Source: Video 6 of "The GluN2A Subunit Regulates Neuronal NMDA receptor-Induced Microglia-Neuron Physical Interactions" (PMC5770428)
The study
The authors use two-photon imaging of acute mouse brain slices to watch microglia, the resident immune cells of the brain, while glutamate receptors of the NMDA type are activated by drugs in the bath. They test how receptor subunit, age and brain region bear on what microglia do.

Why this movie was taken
It compares two regions of the hippocampus, CA1 (left panel) and the dentate gyrus, DG (right panel). Slices are from CX3CR1-GFP/+ mice, in which microglia express GFP (green); neurons are not labelled. Images are maximum projections of z-stacks taken 50-100 µm below the slice surface, at room temperature. The movie covers 5 min before and 15 min during 1 mM glutamate; a "Glu" label is printed on both panels in the last frame. The printed clock runs from 00:00 to 00:20 (h:min), 21 frames, so about 1 min apart. Scale bar 25 µm.

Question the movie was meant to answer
What do microglia and their processes do before and during glutamate in CA1 and in the DG, and how do the two regions compare?

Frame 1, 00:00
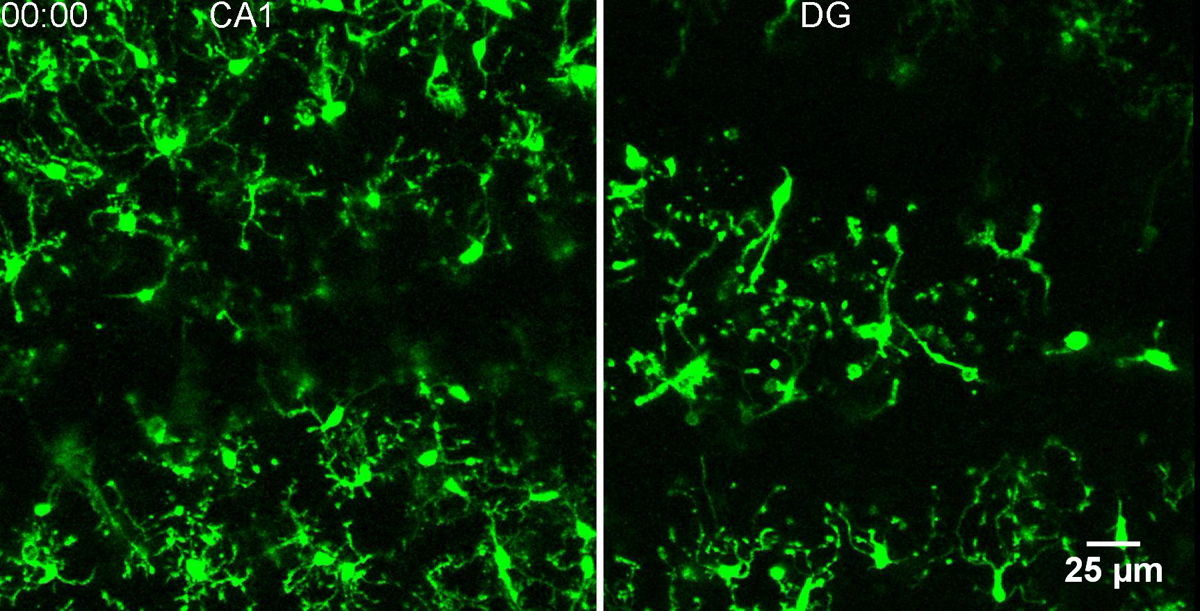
The subject is hippocampal microglia, the brain's resident immune cells, which constantly extend and retract fine processes to sample the surrounding neurons and synapses. GFP driven from the CX3CR1 locus reveals their cell bodies and branches, while the neurons they touch go unlabelled. In other slice work, strong activation of neuronal NMDA receptors leads to ATP release, which microglia sense through P2Y12 receptors, extending processes toward the source. Bath glutamate will test whether CA1 and DG microglia respond alike, although it also acts on other glutamate receptors.

Before glutamate, CA1 microglia are densely branched on both sides of a sparsely occupied band, probably the pyramidal cell layer, where packed neuronal bodies leave little room. DG microglia appear sparser and cluster between two similar gaps, probably granule cell layers flanking the hilus. Many processes end in bulbs, and some form small rings, most clearly in the DG; these could be tips wrapping material or a response to slicing, so the baseline may not be fully quiescent. Apparently detached pieces are probably branches leaving the imaged volume. A hazy, soma-like structure with a thick extension at the edge of the CA1 band has no clear identity. One frame cannot show surveillance speed or direction.

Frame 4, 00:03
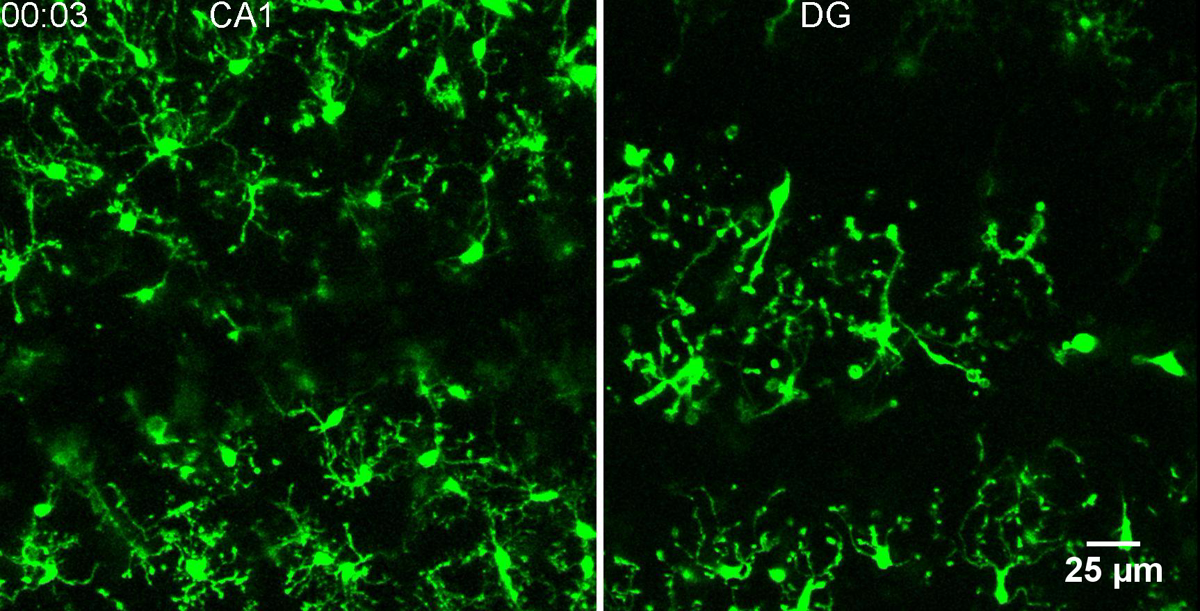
Still without glutamate, microglia in both regions survey their surroundings by remodelling fine processes while their cell bodies hold position. Over three minutes the thick trunks stay put, but thin tips lengthen, shorten or change shape with no shared direction, as expected of surveillance without a common attractant. This remodelling probably depends on actin turnover; in other slice work, baseline surveillance depends on the potassium channel THIK-1 and not on P2Y12.

The DG shows it best. A short process segment reaches into the cell-poor band by 00:03, while one microglial soma beside that band becomes more triangular and loses a small protrusion. The ring ending one long DG branch persists and gains a smaller neighbour, and a round cell nearby forms a bulb beside its soma. The rings therefore form before the drug; their GFP-free centres could be engulfed material or fluid-filled vacuoles. CA1 tips change more subtly in their denser arbors, too crowded here to compare speeds.

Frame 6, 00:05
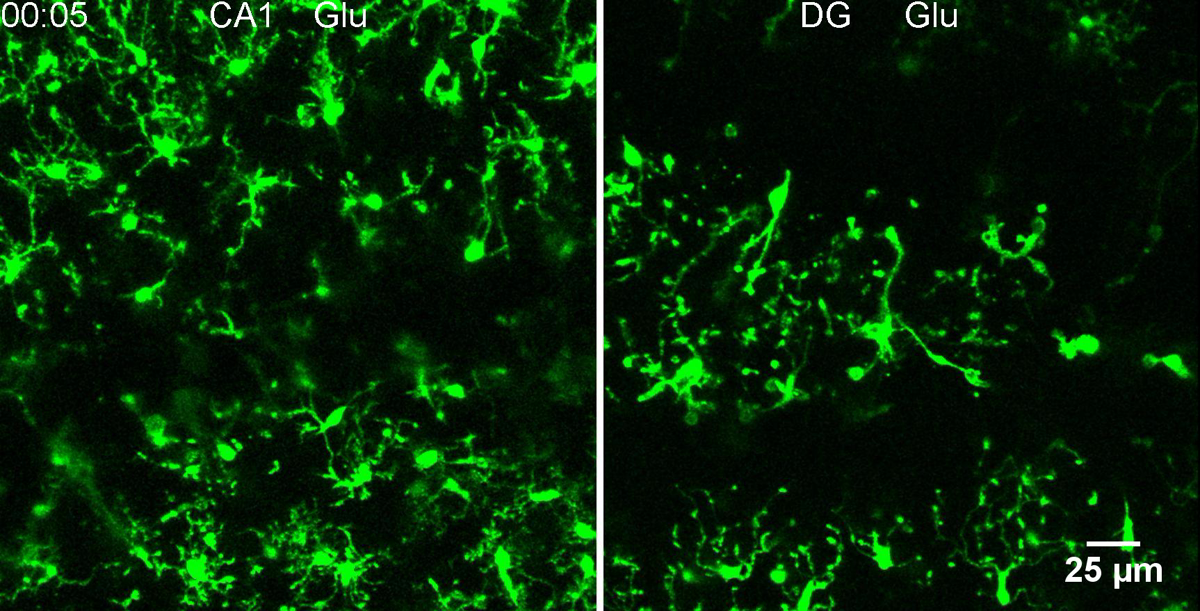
Glutamate has only just been added, and microglia show no shared, directed response in either region yet. In other slice work, the ATP released after NMDA receptor activation takes minutes to draw out processes, so this frame is probably too early.

CA1 arbors nevertheless change abruptly between 00:04 and 00:05: newly GFP-bright area equals about a third of what was there a minute before, against about an eighth in each earlier minute, while the DG slice shows no such jump. One microglial cell now encloses a large GFP-free centre, and a cell bordering the probable pyramidal layer shows a thicker branch. Because a nearby soma dims and blurs, many branches change at once and fine tips do not become more numerous, most of this is probably a shift in imaged depth, perhaps from drug exchange or refocusing, and not process growth.

DG microglia largely keep their arbors. The two somata beside the cell-poor band become more lobed, but they began doing so by 00:04, before glutamate. The terminal ring on the long branch persists while its smaller neighbour opens into a short tail, so small structures turn over within minutes but the ring is stable.

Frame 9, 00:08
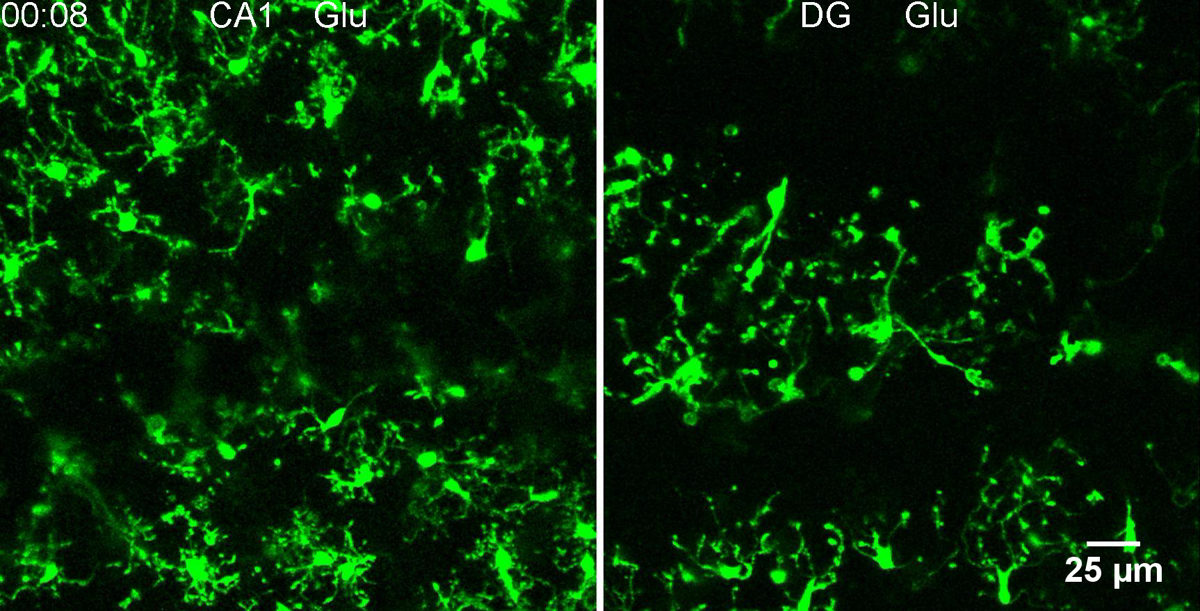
CA1 microglia are now remodelling their branch endings over three minutes of glutamate, probably the start of a response, though not yet a directed one, and fine tips overall are not yet more numerous than before the drug. Near the probable pyramidal layer, one cell progressively sprouts short, curved, knobbed processes around a stationary soma, and the tip of a neighbour's descending branch turns sideways and lengthens. Retraction runs alongside: the branch that had thickened at 00:05 thins and breaks into a bead cluster as its soma dims, although loss from the imaged depth could contribute. Unlike the jump at 00:05, these changes build minute by minute, favouring real remodelling. They fit ATP signalling through P2Y12, but neither is visible here, and surveillance could explain part of it.

DG microglia mostly keep their long trunks and bulbous tips. The lobed cell in the cell-poor band reshapes into knobbed protrusions, continuing pre-drug behaviour. Its neighbour changes more: its bright cell body shrinks to a slanting strand that runs to the edge of the field, with a ring left at the other end, so this cell is probably moving or leaving the imaged depth. The faint thread above the curved cell was already there before glutamate. So far, CA1 has changed more relative to its own baseline.

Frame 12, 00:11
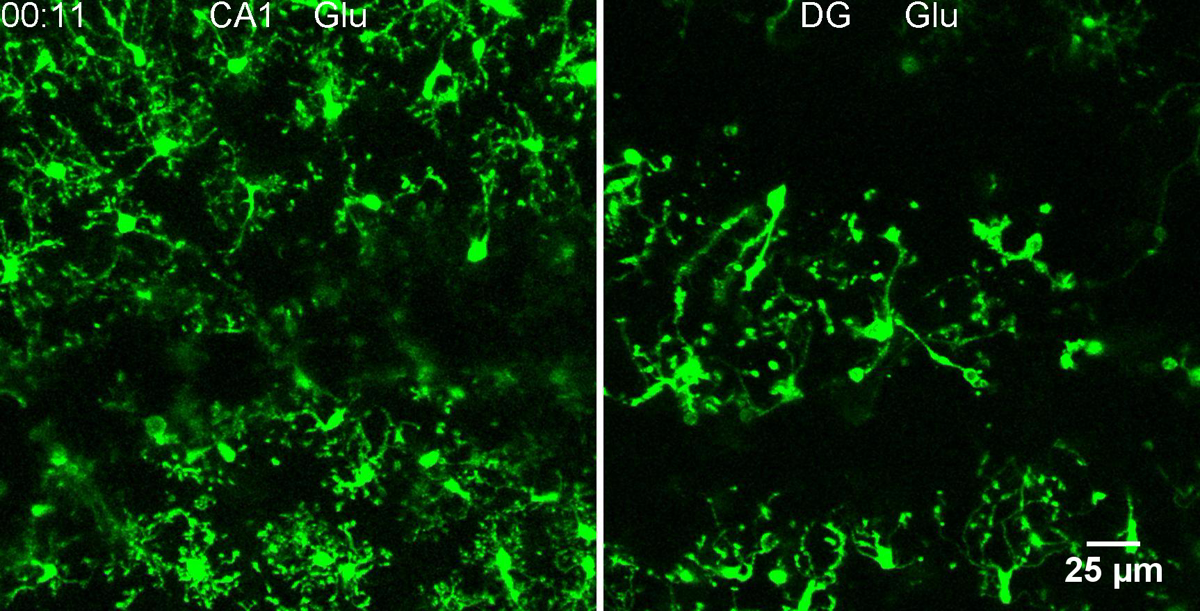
CA1 microglia now respond more clearly to six minutes of glutamate, pushing out many fine, knob-tipped processes while their somata hold position; distinct fine tips are about a fifth more numerous than before the drug. The tufts below the probable pyramidal layer become fuller and more radially spread each minute, and above it small tips multiply into gaps and along the layer's edge. Outgrowth in many directions, without convergence on one point, would fit ATP released diffusely by many activated neurons, though neither ATP nor neuronal activity is visible here. Some branches withdraw: the sideways tip noted at 00:08 disappears, and a soma bordering the layer loses its slender process. Tissue swelling or a depth shift could reveal some of the tips.

DG microglia keep their main trunks and show no clear gain in tips, and the paired terminal rings persist. The main changes are local. The curved cell's trailing process rounds into a bulb by 00:10, then a lobed tuft by 00:11, while its opposite end becomes ruffled and the faint thread above it shortens to a spot. In the cell-poor band, the shrinking cell's remaining bright body now lies at the edge of the field, apart from its ring, so it probably moved while most somata stayed put. CA1 remains the more widespread responder.

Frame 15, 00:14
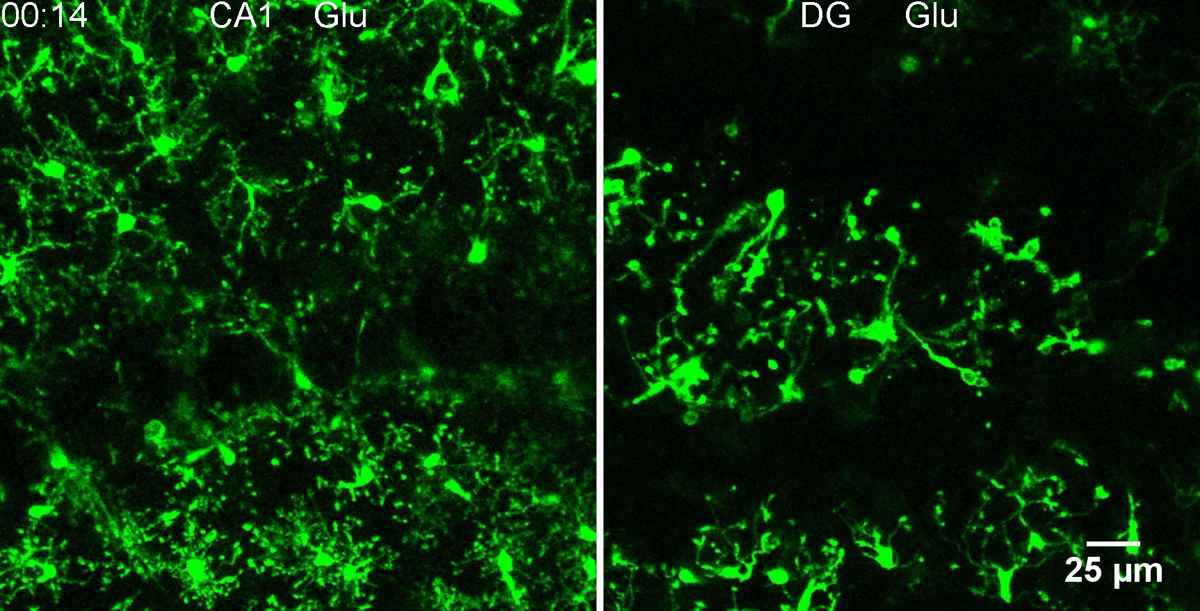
CA1 microglia carry their outgrowth further after nine minutes of glutamate, with fine tips now about 40% more numerous than before the drug and spreading away from the parent branches. Below the probable pyramidal layer, compact tufts loosen into broad fields of short processes that nearly fill the gaps between stationary somata. Within the layer itself tips have roughly tripled from a low start, and thin processes reach in, including one that sharpens beside a triangular soma. Still without a common target, this fits an attractant arising at many sites, perhaps ATP from activated neurons. A depth shift contributes, however: several somata bordering the layer fade as the triangular cell sharpens, and the hazy soma-like structure resolves into a compact GFP-filled body, so at least that part is probably a microglial cell coming into view. The finer mesh along its extension could be microglial processes covering a dendrite or vessel, but neither is labelled.

DG microglia also remodel, but locally. A hooked cell in the cell-poor band opens into a flatter, branched form, and the curved cell's trailing tuft extends short projections. Long trunks and the terminal ring persist, and tips are barely more numerous, so the regional contrast has grown.

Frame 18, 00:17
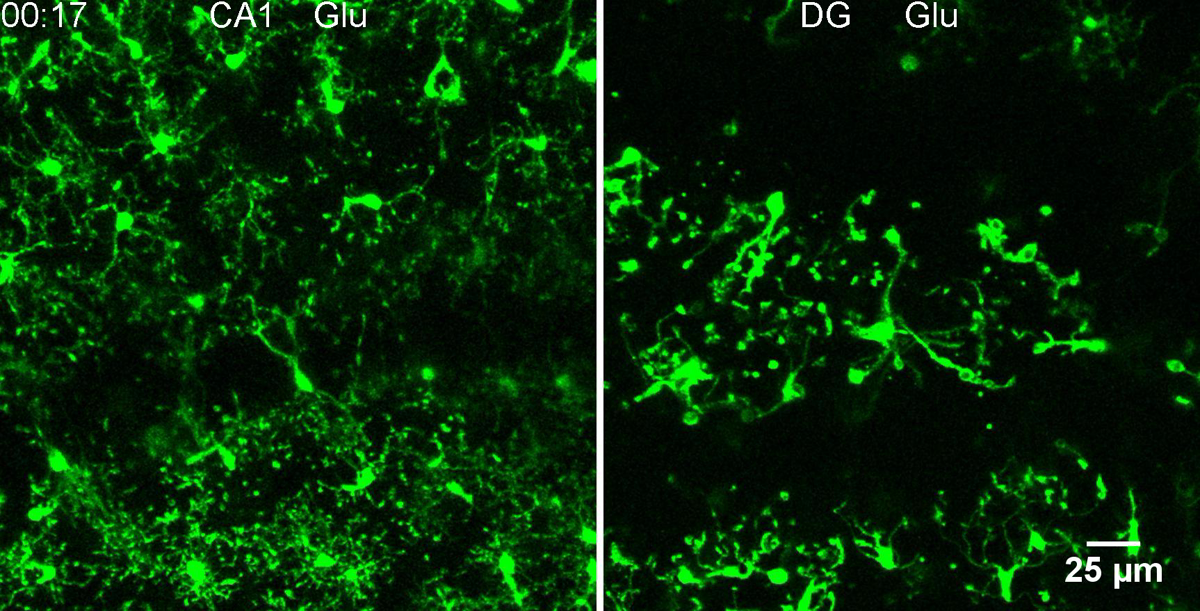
CA1 microglia keep elaborating their endings after twelve minutes of glutamate: below the probable pyramidal layer, knobbed tufts become a finer, more even mesh of tips around stationary somata, again with no common target. Depth change now matters more, however. A soma above the layer dims to haze by 00:16, a ring-shaped cell at the lower border blurs, and other small bodies brighten. The triangular cell's sharper forked branches may therefore be partly unmasked rather than grown. Glutamate-driven tissue swelling is a possible cause, though not measured here.

DG microglia now show some outgrowth of their own. The central cell sprays short processes from the underside of its soma by 00:16, and its long branch reaches about 10 µm farther, beyond its terminal ring, by 00:17. The two thin processes running beside that branch are not a new response: one lay there before glutamate and the second by 00:12. A spindle-shaped cell builds side knobs along its trunks while its neighbourhood's long curved process breaks into pieces, through retraction or loss from the imaged volume, and the hooked cell in the cell-poor band stretches into a straight bar. DG microglia can thus extend processes in glutamate, but fewer visibly do so, making the regional difference one of extent and perhaps timing.

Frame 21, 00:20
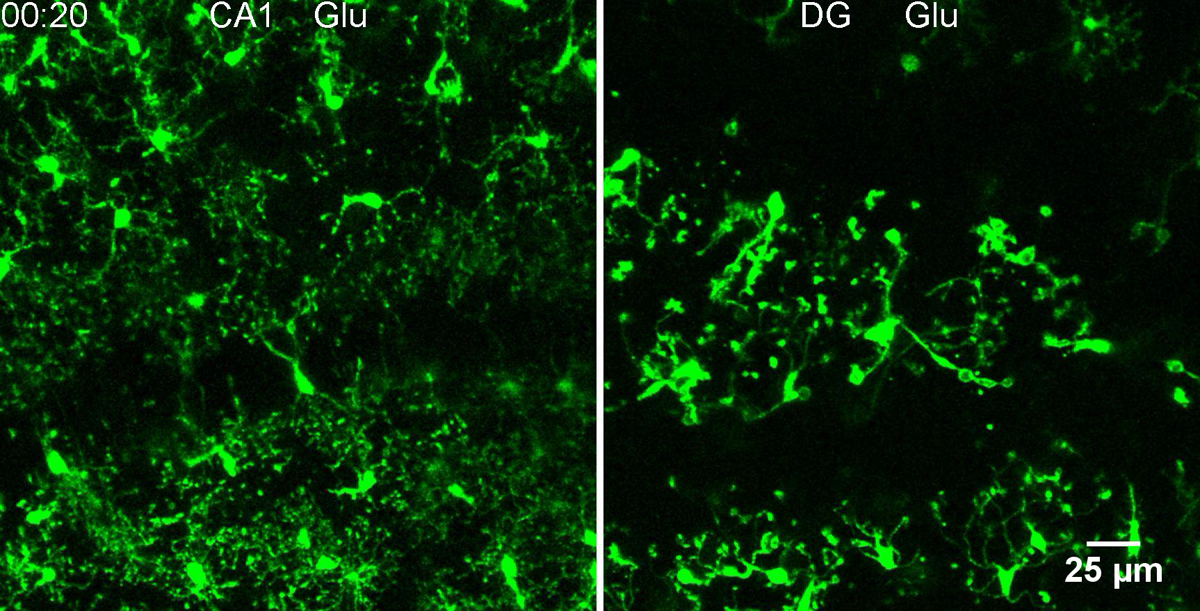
CA1 microglia sustain their outgrowth through the end of fifteen minutes of glutamate, with fine tips holding at about one and a half times their pre-drug number since 00:17. Below the probable pyramidal layer, tips remain spread between stationary somata. Above it they form looser, speckled fields as parent branches become harder to trace and GFP-bright area falls below its starting level, through thinning, retraction or loss of depth. This still fits a signal released at many sites, such as ATP from activated neurons. Not every process advances: the triangular cell's fork shortens and a nearby cell's straight process draws in. A small body that had brightened fades again by 00:19, so depth shifts persist.

DG microglia keep remodelling with only a small gain in tips. The central cell withdraws much of the spray beneath its soma, but the two thin processes beside its long branch remain, and the extension beyond its ring, after partly shortening, reaches out again to end in a bulb. The straight bar in the cell-poor band shortens and knobs at 00:20. Different neuronal release or microglial sensitivity could explain the regional contrast. Simple inability to extend is unlikely, because in a companion recording DG microglia converge on a laser wound. Single fields without receptor blockers cannot go further, and the bulbous DG baseline may also matter.

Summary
Microglia sample the brain by extending and retracting fine processes from nearly stationary somata. In other slice work, NMDA receptor activation makes neurons release ATP, which draws these processes out through P2Y12. Before glutamate (00:00-00:04), both regions show undirected surveillance, although bulbs and rings in the DG suggest slicing had already affected its microglia. At 00:05 CA1 arbors change in a single step that adds no tips, probably a depth shift. From 00:08 CA1 microglia remodel their endings into knob-tipped tufts; fine tips then outnumber the baseline by about 20% at 00:11, 40% at 00:14 and 50% from 00:17 to 00:20, while parent branches become harder to trace. The tips converge on no single point, which would fit ATP arising at many sites, but ATP and neuronal activity are not visible. DG microglia mainly keep their trunks, gain few tips (under 10% until 00:19, about 14% at 00:20) and remodel locally: one central cell lengthens its long branch by about 10 µm by 00:17, partly shortens it, then extends it again by 00:20. CA1 somata fade and appear through the glutamate period, so depth shifts, perhaps from tissue swelling, revealed or hid some processes.

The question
The movie answers this partly. Before glutamate, processes in both regions turn over without a shared direction (00:00-00:04). During glutamate, CA1 microglia develop widespread, sustained fine outgrowth, shown by comparing 00:00 with 00:11, 00:14 and 00:20. It is most lasting below and within the probable pyramidal layer. DG microglia show less, and it is local: main trunks remain recognisable from 00:00 to 00:20. A companion recording with NMDA shows the same contrast (about 55% more tips in CA1, 13% in the DG), and in another companion recording DG microglia converge on a laser wound, so they can extend processes. The cause of the contrast stays open, because each region has one field here, cell density and baseline shape differ, depth shifts affect CA1, and no receptor is blocked. In other slices, the process convergences induced by 1 mM glutamate need NMDA receptors and P2Y12 (PMC5237828), but this movie cannot assign its response to either.

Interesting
First, CA1 tips multiply within the formerly sparse probable pyramidal layer, roughly doubling by 00:10, tripling by 00:14 and still rising at 00:20. Microglia may be approaching active or swelling neuronal bodies. I am moderately sure many tips are new there, but not that they contact neurons, because the imaged depth also drifts. Labelled neurons, a volume marker and full z-stacks, with P2Y12 blocked, would test this.

Second, one DG branch bears a ring that lasts from 00:00 to 00:20, gaining and losing smaller neighbours, while the branch later grows beyond it. It could be a phagocytic cup or vacuole, or a slicing artefact. The ring is clear, but its function is uncertain. Fluid-phase dye, lysosomal labelling and in vivo imaging could separate these.

Third, two compact DG cells in the cell-poor band change shape most. One goes from rounded (00:00) through lobed and hooked (00:05-00:11) to elongated (00:14-00:19), then shortens at 00:20. The other's cell body shrinks from 00:05 and ends up at the edge of the field by 00:11, leaving a ring behind. They may be injury-activated microglia, or other CX3CR1-expressing cells such as macrophages. I am confident of the shape changes, but not of identity, migration or dependence on glutamate, since both began changing before the drug. P2Y12 or TMEM119 staining and vehicle controls would help.

